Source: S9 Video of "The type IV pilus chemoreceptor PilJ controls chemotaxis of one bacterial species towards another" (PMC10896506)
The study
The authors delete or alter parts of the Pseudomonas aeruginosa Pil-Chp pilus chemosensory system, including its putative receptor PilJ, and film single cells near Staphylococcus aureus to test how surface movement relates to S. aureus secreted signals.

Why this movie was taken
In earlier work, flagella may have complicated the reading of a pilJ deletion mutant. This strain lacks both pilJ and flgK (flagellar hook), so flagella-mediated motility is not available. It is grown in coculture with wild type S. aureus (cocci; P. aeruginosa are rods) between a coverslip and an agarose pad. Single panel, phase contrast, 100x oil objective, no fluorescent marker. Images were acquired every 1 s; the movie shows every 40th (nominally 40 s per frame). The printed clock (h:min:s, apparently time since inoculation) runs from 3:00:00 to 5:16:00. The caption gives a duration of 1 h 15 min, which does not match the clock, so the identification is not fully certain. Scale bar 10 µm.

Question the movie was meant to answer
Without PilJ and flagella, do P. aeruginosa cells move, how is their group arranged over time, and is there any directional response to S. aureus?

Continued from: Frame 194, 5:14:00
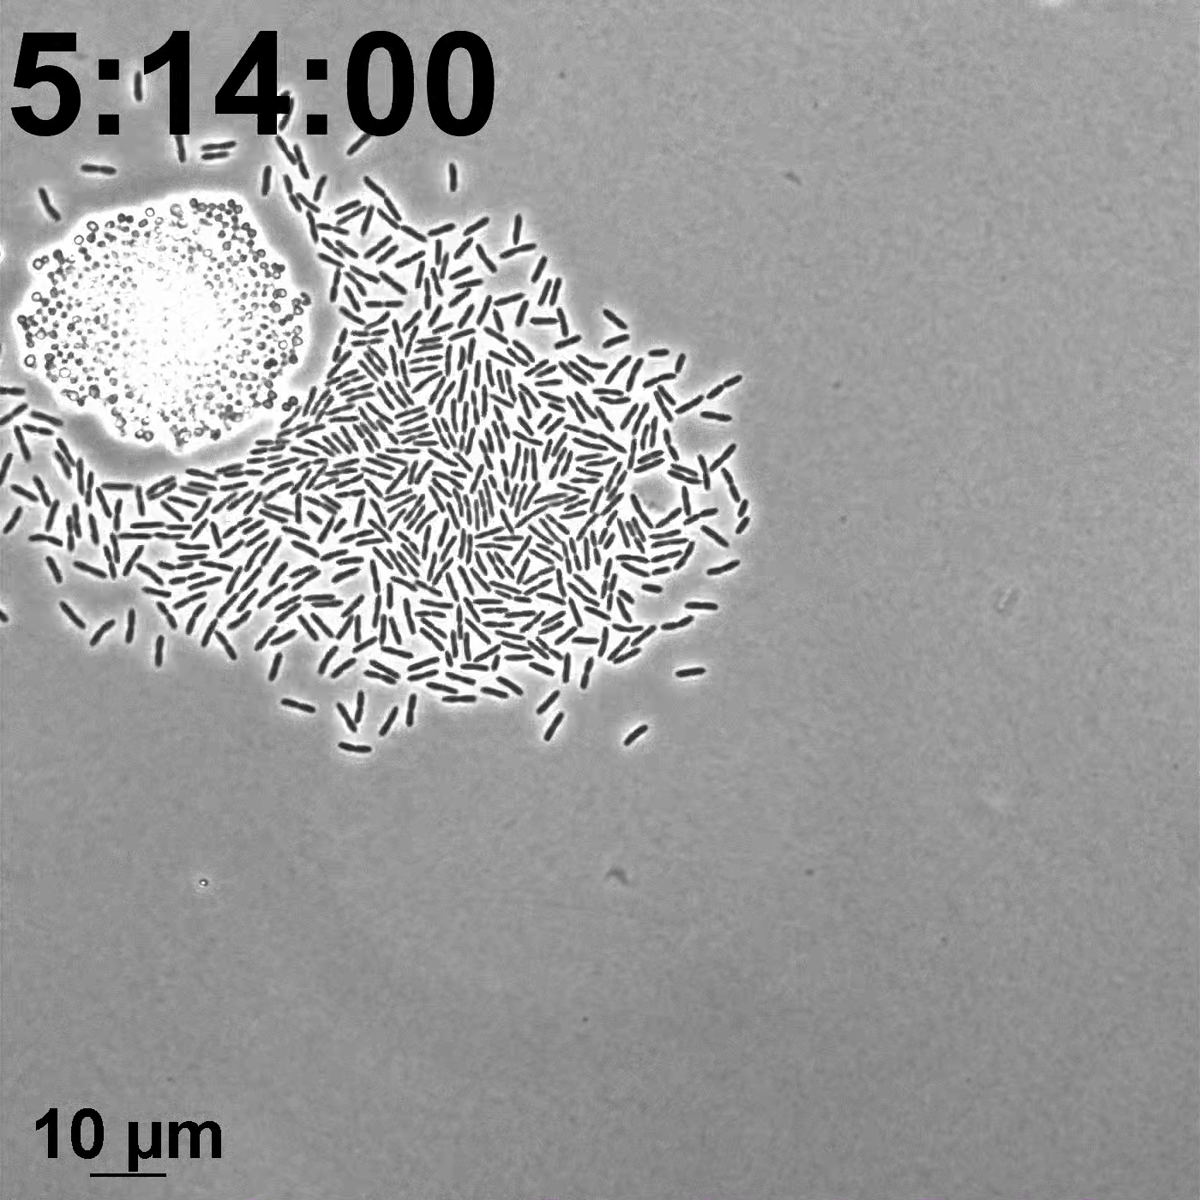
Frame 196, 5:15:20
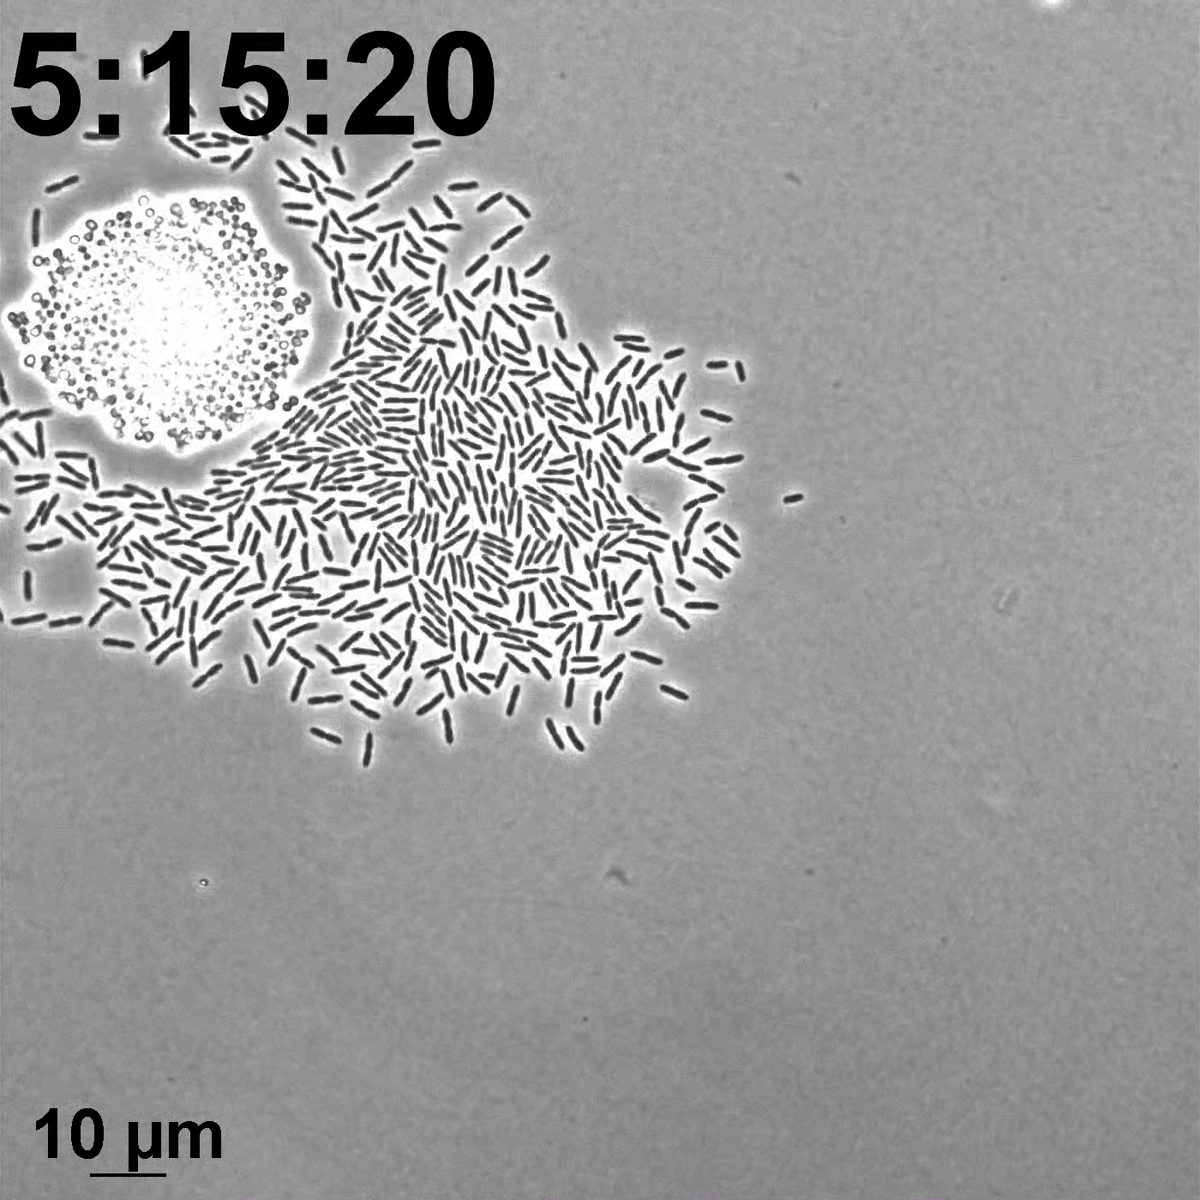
The *P. aeruginosa* are now shedding cells even from the far flank, so the loosening has reached the side most distant from *S. aureus*. A short, probably newly divided rod there leaves the edge and then moves outward about 2.5 µm in 40 s while turning about 30°, ending several micrometres from the group in nearly the opposite direction from the cocci. With no neighbour to push it, it must be carried by diffusion or drift, or pulled by weak pili; the short track cannot say which. Below the group, the lone rod can no longer be identified with confidence, as other singles now sit near its place.

Within the group, rods keep rearranging. The gap inside the far flank widens to about 6 to 8 µm, and another about 8 µm wide opens in the lower arm in the last 40 s, bordered by rods lying nearly end to end. Adhesion or pilus contacts could hold such chains together.

The foremost upper rods slow to about 4 to 5 µm in 80 s yet still bend around the nearly stationary cluster, while about five rods bunch behind them. Dispersal without PilJ or flagella is clear; self-propulsion and steering toward *S. aureus* are not.

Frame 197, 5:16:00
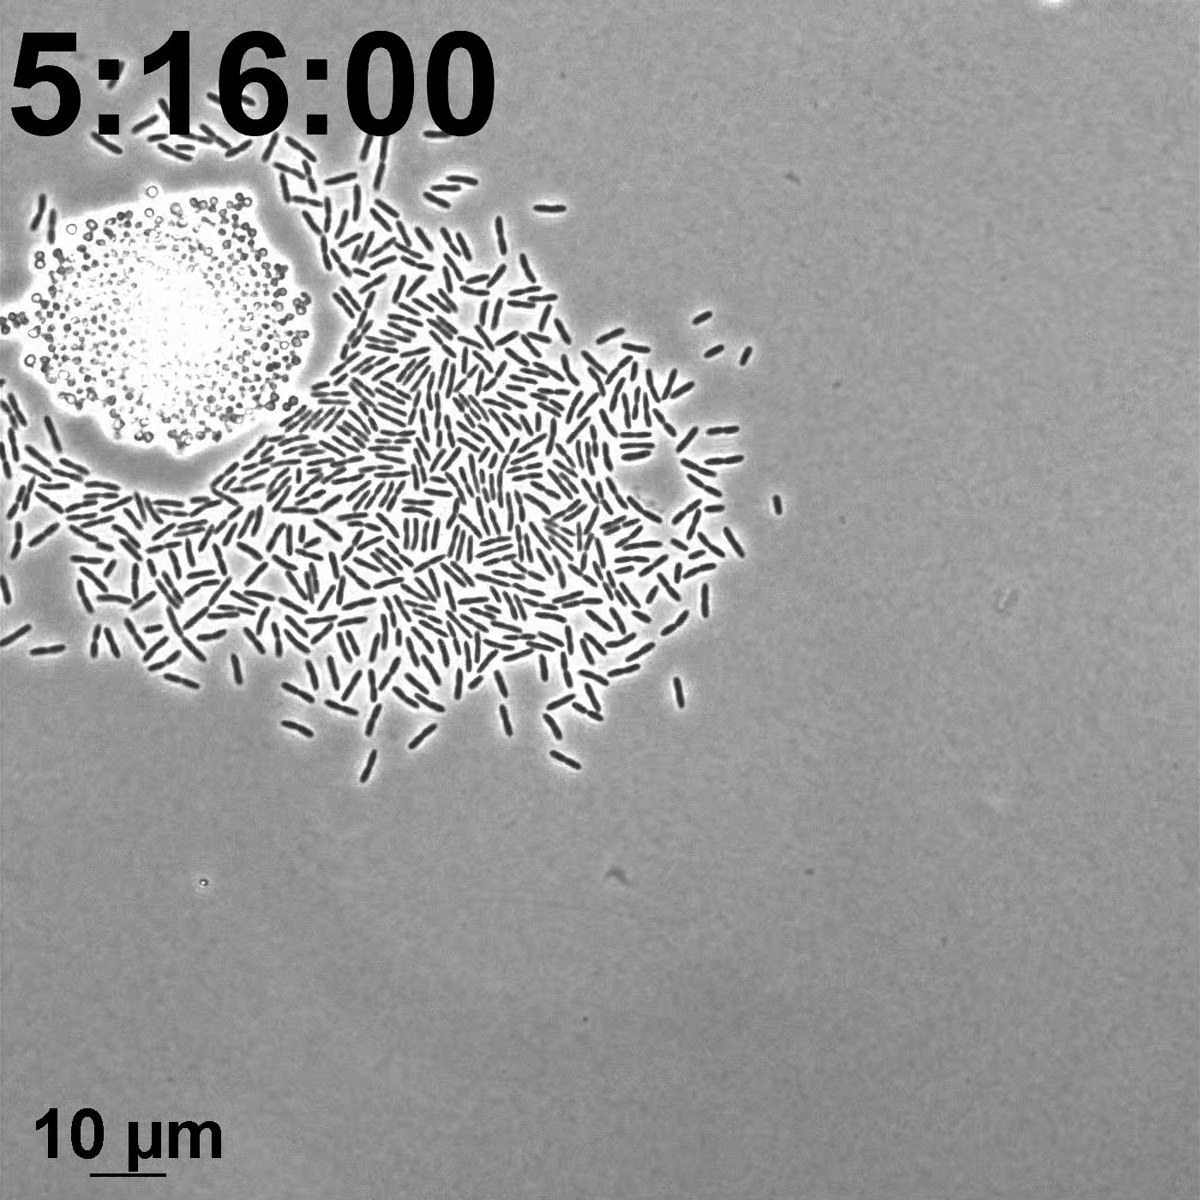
The *P. aeruginosa* keep rearranging to the end, but their paths keep reversing, so outward travel is not a steady escape. The rod shed from the far flank turns nearly a right angle and comes back about 2 µm toward the group, as a loosely held, diffusing rod would. One of the foremost upper rods moves about 5 µm to lie beside the other, within a few micrometres of the cocci, while more rods bunch behind. On the upper flank three rods sit together off the edge and another stands alone.

The near end-to-end rods bordering the lower-arm gap have come apart within 40 s, so any adhesion or pilus link there was brief. The *S. aureus* cluster stays largely whole and unentered, ringed over much of its edge by a rod-free strip several micrometres wide.

Overall, growth-driven spread gave way after about 4:48 to a loosening that began on the *S. aureus* side and crossed the group. Rods later moved sideways about as much as lengthwise and tumbled, which suggests mainly passive spreading rather than twitching, with weak pilus activity not excluded. The early surge favours *S. aureus*, but individual cells show no clear steering.

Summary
*P. aeruginosa* rods on a surface spread by growing against each other, by pulling with type IV pili, or passively once their grip loosens. Lacking the putative receptor PilJ and the flagellar hook, this strain first spreads mainly by growth. From 3:00 to about 4:44, rods elongate and divide in tight, aligned patches, the group's area doubling about every 35 to 45 min. Most edges advance only a few micrometres per 17 minutes, on several sides, and no cell leaves. From about 4:14, patches buckle and alignment breaks down. The *S. aureus* cluster meanwhile grows in place from about 12 to nearly 30 µm.

The group then loosens from the *S. aureus* side. Rapid neighbour exchange begins at the front at about 4:45 and reaches the far side by about 5:01 to 5:05. The facing edge gains about 5 µm from 4:48 to 4:52:40, and rods separate by 4:56. They reach the cluster by about 4:59 and flow around it in two arms. Gaps open and close throughout, and by 5:16 singles are scattered along several sides.

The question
The movie answers this partly. Rods clearly change place after 4:48, but whether they propel themselves is doubtful. Free rods from about 5:07 move sideways about as much as lengthwise and often turn 45° or more in 40 s; one lone rod moved about 5 µm per step, mostly broadside (5:11:20 to 5:12:40). In this paper's movie of a flagella-less strain with truncated PilJ, moving rods travel along their length with little turning. Passive drift or diffusion therefore fits better than twitching. Other authors report this double mutant as non-motile even as single cells near *S. aureus* [PMC12632253]. One rod did move lengthwise in stop-and-go steps (4:58 to 5:04), so weak pilus activity is not excluded.

Arrangement is clear: a compact, aligned group (3:00, 4:08:40) becomes a loose, mostly connected one that wraps around the cocci (5:04 onward). Directional response is unresolved. The surge favours *S. aureus*, but singles also leave sideways and away (5:11:20, 5:15:20), and paths reverse; a loosening that starts beside the cocci would give this bias without sensing. One field without a pilus-less mutant or an *S. aureus*-free control of this strain cannot decide, and the clock mismatch leaves identification slightly uncertain.

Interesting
1. The loosening crosses the group from the *S. aureus* side in roughly 15 to 20 min, and the covered area then grows about 2.5-fold in 20 min, against roughly 1.5-fold expected from growth. A surfactant from the cocci or liquid under lifted pad could do this; crowding may contribute, since wild type alone also sheds singles late. The timing is well supported, the cause is not. Repeat with a pilus-less, flagella-less strain and with *S. aureus* lacking phenol-soluble modulins, and film faster to separate diffusion from pulling.

2. Rods circle the cluster without entering, and a nearly cell-free strip several micrometres wide widens around much of it (5:11:20, 5:16); in the wild-type coculture movie rods lie against the cocci. In other work a pilus-less mutant also failed to invade [PMC11389416]. Liquid beneath lifted pad or a local inhibitor could keep the strip clear. I am fairly sure of the strip, unsure of its cause. Replace the cluster with inert beads of similar height, and image the pad gap with fluorescent dye.

3. Small groups of cocci loosen and shift from about 5:06, some where no rods are visible. Pile collapse, fluid movement or *P. aeruginosa* products could do this; confidence in any cause is low. Film *S. aureus* alone, with tracer beads, and beside a pilus-less mutant, using a wider field.

